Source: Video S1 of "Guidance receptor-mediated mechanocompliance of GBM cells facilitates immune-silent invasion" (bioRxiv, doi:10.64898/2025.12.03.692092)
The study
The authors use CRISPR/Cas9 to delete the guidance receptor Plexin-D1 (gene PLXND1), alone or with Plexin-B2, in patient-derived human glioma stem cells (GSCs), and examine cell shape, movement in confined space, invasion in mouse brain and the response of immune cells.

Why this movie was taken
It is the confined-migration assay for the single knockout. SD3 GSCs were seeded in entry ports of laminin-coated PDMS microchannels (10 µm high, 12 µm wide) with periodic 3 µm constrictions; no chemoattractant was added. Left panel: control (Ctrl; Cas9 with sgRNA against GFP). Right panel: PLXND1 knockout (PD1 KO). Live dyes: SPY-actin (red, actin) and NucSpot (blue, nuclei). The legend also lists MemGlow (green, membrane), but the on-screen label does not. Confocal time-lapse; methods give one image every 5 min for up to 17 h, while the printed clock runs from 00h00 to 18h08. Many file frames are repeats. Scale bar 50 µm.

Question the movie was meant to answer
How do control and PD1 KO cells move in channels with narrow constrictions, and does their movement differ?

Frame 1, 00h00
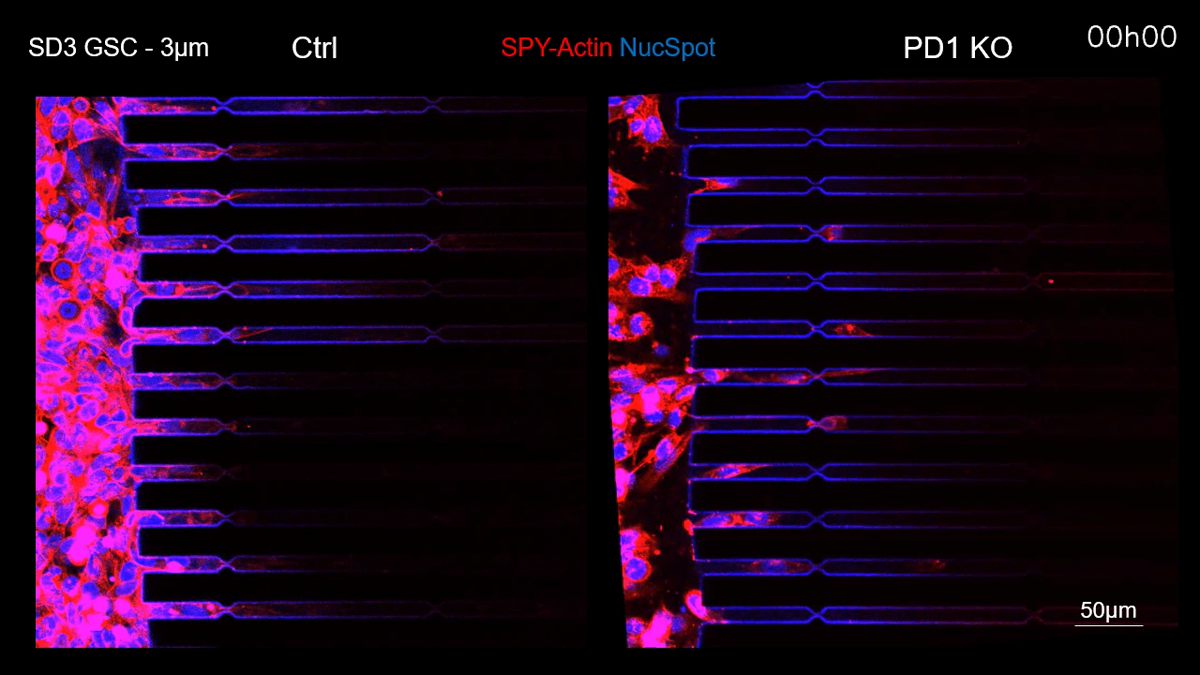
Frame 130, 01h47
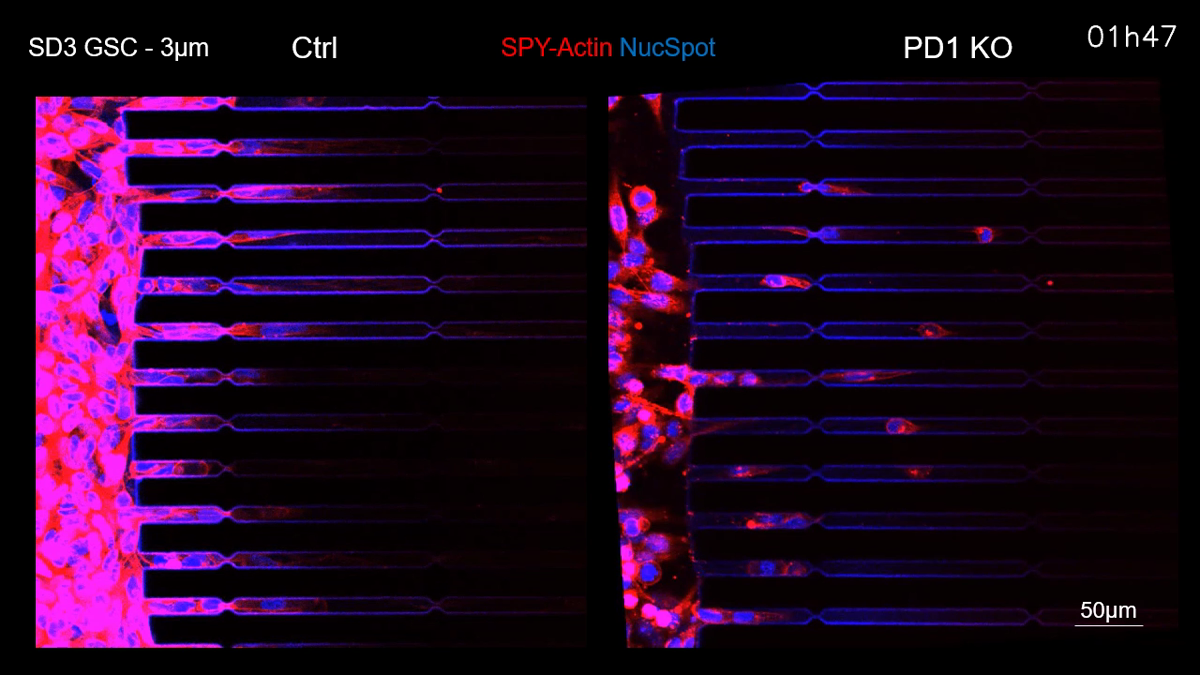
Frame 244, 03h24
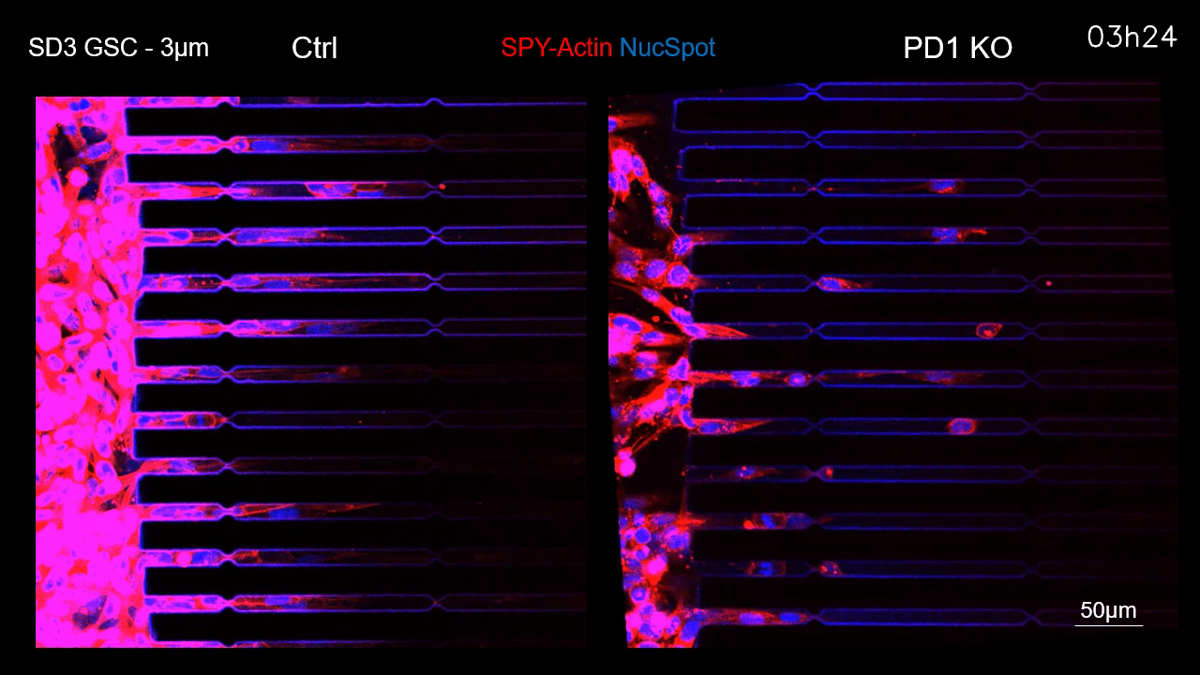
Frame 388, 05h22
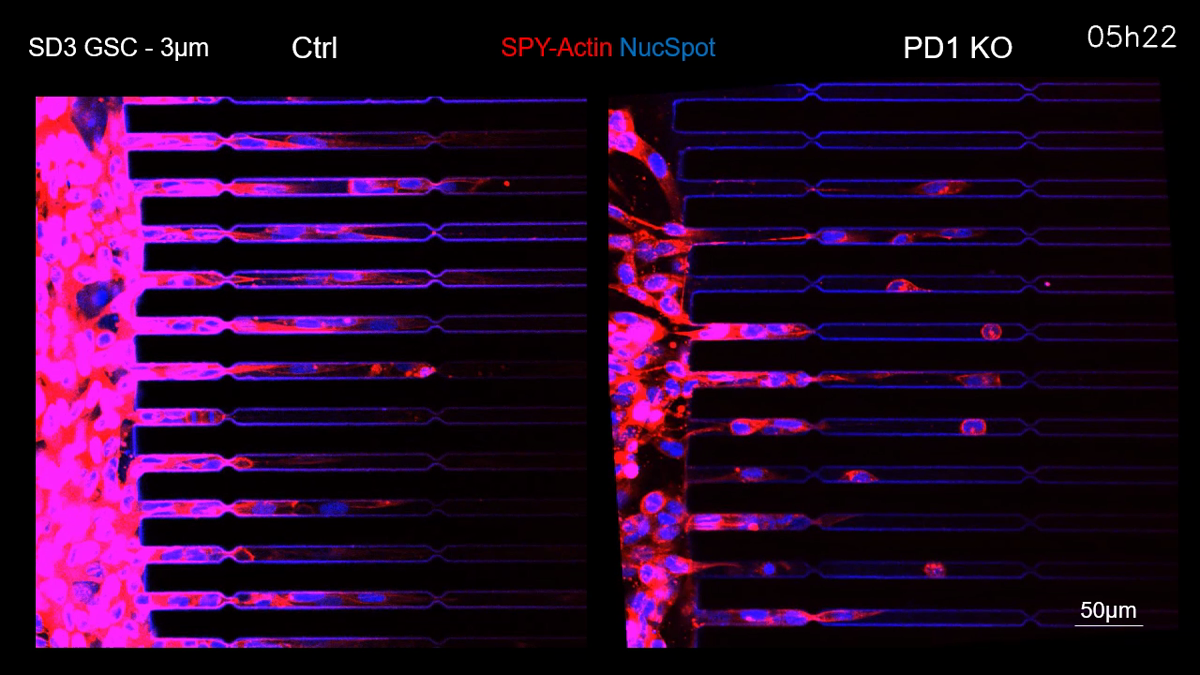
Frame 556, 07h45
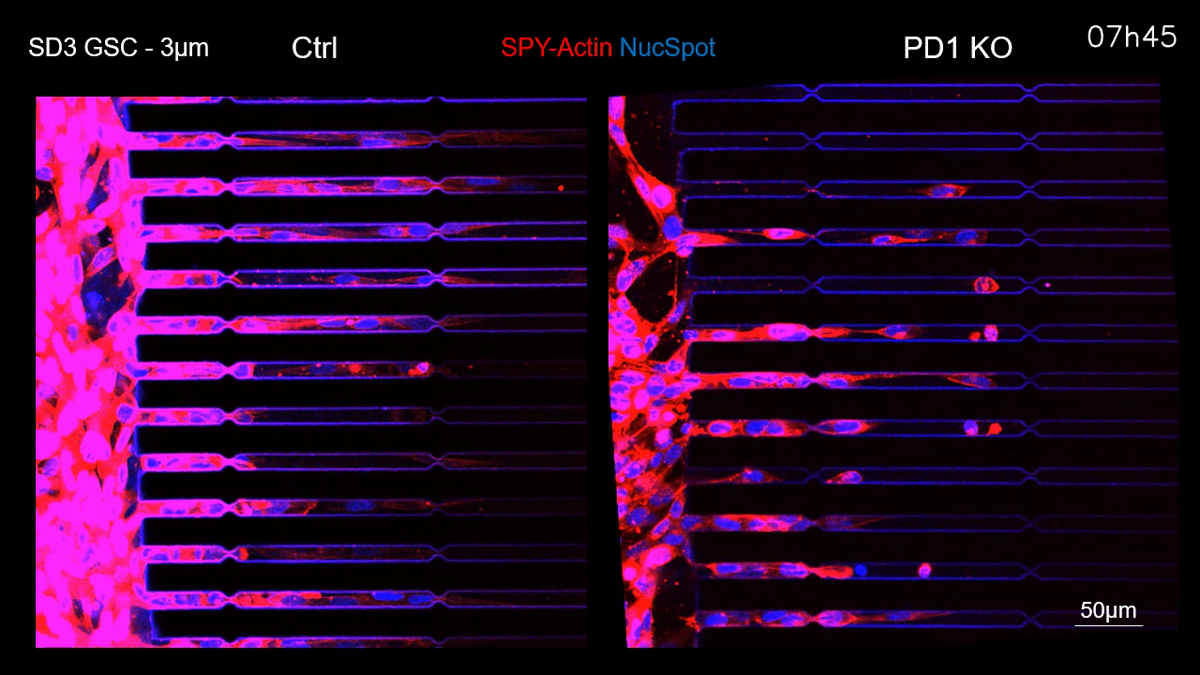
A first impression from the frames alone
A particle parked at a constriction for hours moves outward ahead of a control file, possibly reporting fluid or front pressure. Seen: a small bright particle sits at the second control constriction from 00h00 to about 04h. It then moves outward step by step until about 09h47, roughly 100 µm by eye, as the file behind sends its front into and through that gap. In the knockout panel a similar particle beyond a second constriction hardly moves for many hours, and no cell passes that gap. A fainter particle in a mid-field control channel also seems to drift outward early, while that channel's leader nucleus is still held at the first constriction. Inference: cells that fill the lumen may act as pistons and push fluid ahead of them, or the particle rides at the tip of a front too dim to see. Either way it would show that the front reaches, or acts, farther than the visible cell.

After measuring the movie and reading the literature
Stuck debris moves when a cell reaches it
In one control channel, a speck parked at a narrow gap for over three hours began to move as a cell's thin front reached it, then wandered, stuck and was passed, so it is no evidence that the cells push fluid ahead of them.

Fluid flow, the reader's main idea, was not measured and cannot be measured from this file: there are no inert beads, no MemGlow and only one image per 5 min. What can be said concerns one control particle.

It is real. It sits just beyond the second constriction for 3.5 hours (step SD 0.45 µm), then travels about 105 µm to the field edge by about 9 h. Drift along the channel is under 1 px.

Its history points to contact. Movement starts at frame 289, as an actin-rich process squeezes through the gap and reaches it. For 40 minutes it goes only forward, 31.6 µm, with that process. It then comes loose and for 80 minutes moves both ways, with no significant mean drift (+2.0 µm per 5 min, SD 8.9, n=12, t=0.78). Its step size fits Brownian motion of a sphere about 4 µm wide (D 0.13 measured, 0.16 µm²/s calculated). It next stays still for 1.3 hours as the front comes up, hops about 19 µm, stays still for 0.85 hours, and leaves with the cells. Three of three restarts came with a cell at or near it.

Several results pull the other way. One cell passed without moving it. Once, after falling back close to the front, it ran about 32 µm outward, which may be a push. Debris in two other control channels spreads outward past the gap, and one S6 double-knockout channel shows outward-weighted motion, though another shows the reverse. None of these gives a clean flow value.

Three of three particles in a neighbouring control channel barely shift before the front arrives, and 6 of 6 selected spells in Video S6 stay within 4 px. These were chosen as still, probably adhered particles, so they do not rule out slow flow. The still knockout particle (SD 0.35 px) is no contrast, because no front crossed that gap.

The mid-field particle moves with a dim body carrying actin and nuclear signal; similar bodies run ahead in three more control channels. Dyes were added 4-24 h after seeding, so these are probably earlier, dimmer cells. The front can thus lie farther on than the display shows. That does not explain the main particle.

The paper's microchannel panels (Figs. 2 and 4) and the passages read do not report particle motion. The nearest paper opened, PMC11495937, used beads under imposed pressure. A stuck particle freed by contact, then diffusing, is ordinary.

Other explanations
1. Piston or fluid pressure (about 12%). For: mean free step is positive (+2.0 µm per 5 min, standard error 2.6), and plug flow at the front's speed would give roughly +1 µm; debris in y374 and y604 spreads outward past gaps in kymographs, not cleanly tracked. Against: mean not different from zero, large backward steps; the y374 track has mean +0.56 µm, t=0.61, n=37, but is gappy. The particle's immobile spells argue against a strong push but, if it was adhered, not against slow flow.
2. Particle tied to a front or tether too dim to see (about 8%). For: true or nearly true in the contact phase; dim moving bodies precede bright cells in 4 control channels (y420, y466, y512, y558). Against: mostly background-level signal behind the detached particle, backward motion, and a cell passing it while it stays still. A thin membrane tether is not excluded.
3. Bulk flow independent of the cell file (about 5%). For: specks occur and increase near the port in 2 of 2 KO channels without cells (y91, y139); one S6 DKO channel (y628) has outward-weighted lags (+0.74 to +1.00), while y388 is negative (-0.32 to -0.70) and others are mixed. Against: no consistent direction; lag peaks mostly near zero, so flow was not measured.
4. Stage drift: excluded.
5. Plexin-D1 effect: not testable; one particle per genotype, and the KO one was never reached by a front.

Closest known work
Nearest paper opened (passages): PMC11495937. Same: particles used as flow reporters in microchannels, with flow halted or reduced by confined cells. Differs: imposed pressure and added beads; no chance debris touched by a cell process. Left as new: only one particle's history, which is a minor case of known physics.
Not opened, abstracts only: PMC9561764 (hydraulic resistance speeds 2D migration in viscous medium); PMC9576788 (osmotic engine in confined migration); PMC12307229 (leukocytes push surroundings with central actin); PMC12140350 (pioneer cells deform a liquid interface). Same: cell-fluid coupling or pushing on surroundings. Differs: none, by abstract, reports a particle parked and then carried at a constriction.

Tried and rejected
First registration failed on a software option, redone. First tracker lost the particle after about 4.6 h; discarded, retracked. Tracking after about 9.1 h is invalid as the particle leaves the field. Threshold fronts in checks jump (in S6 the front even retreats during some spells, e.g. y76 x=990: 450, 500, 394), so contact was timed from the montage. A fourth y236 entry (x=458) in a check overlaps the x=455 particle and is not counted. The y374 track has gaps and a likely identity switch near 9 h. Lag correlation gave no trustworthy flow value. Early speck counts in a check include fixed wall texture. KO row y46 was on-screen text. Checks asked for movies not yet opened.

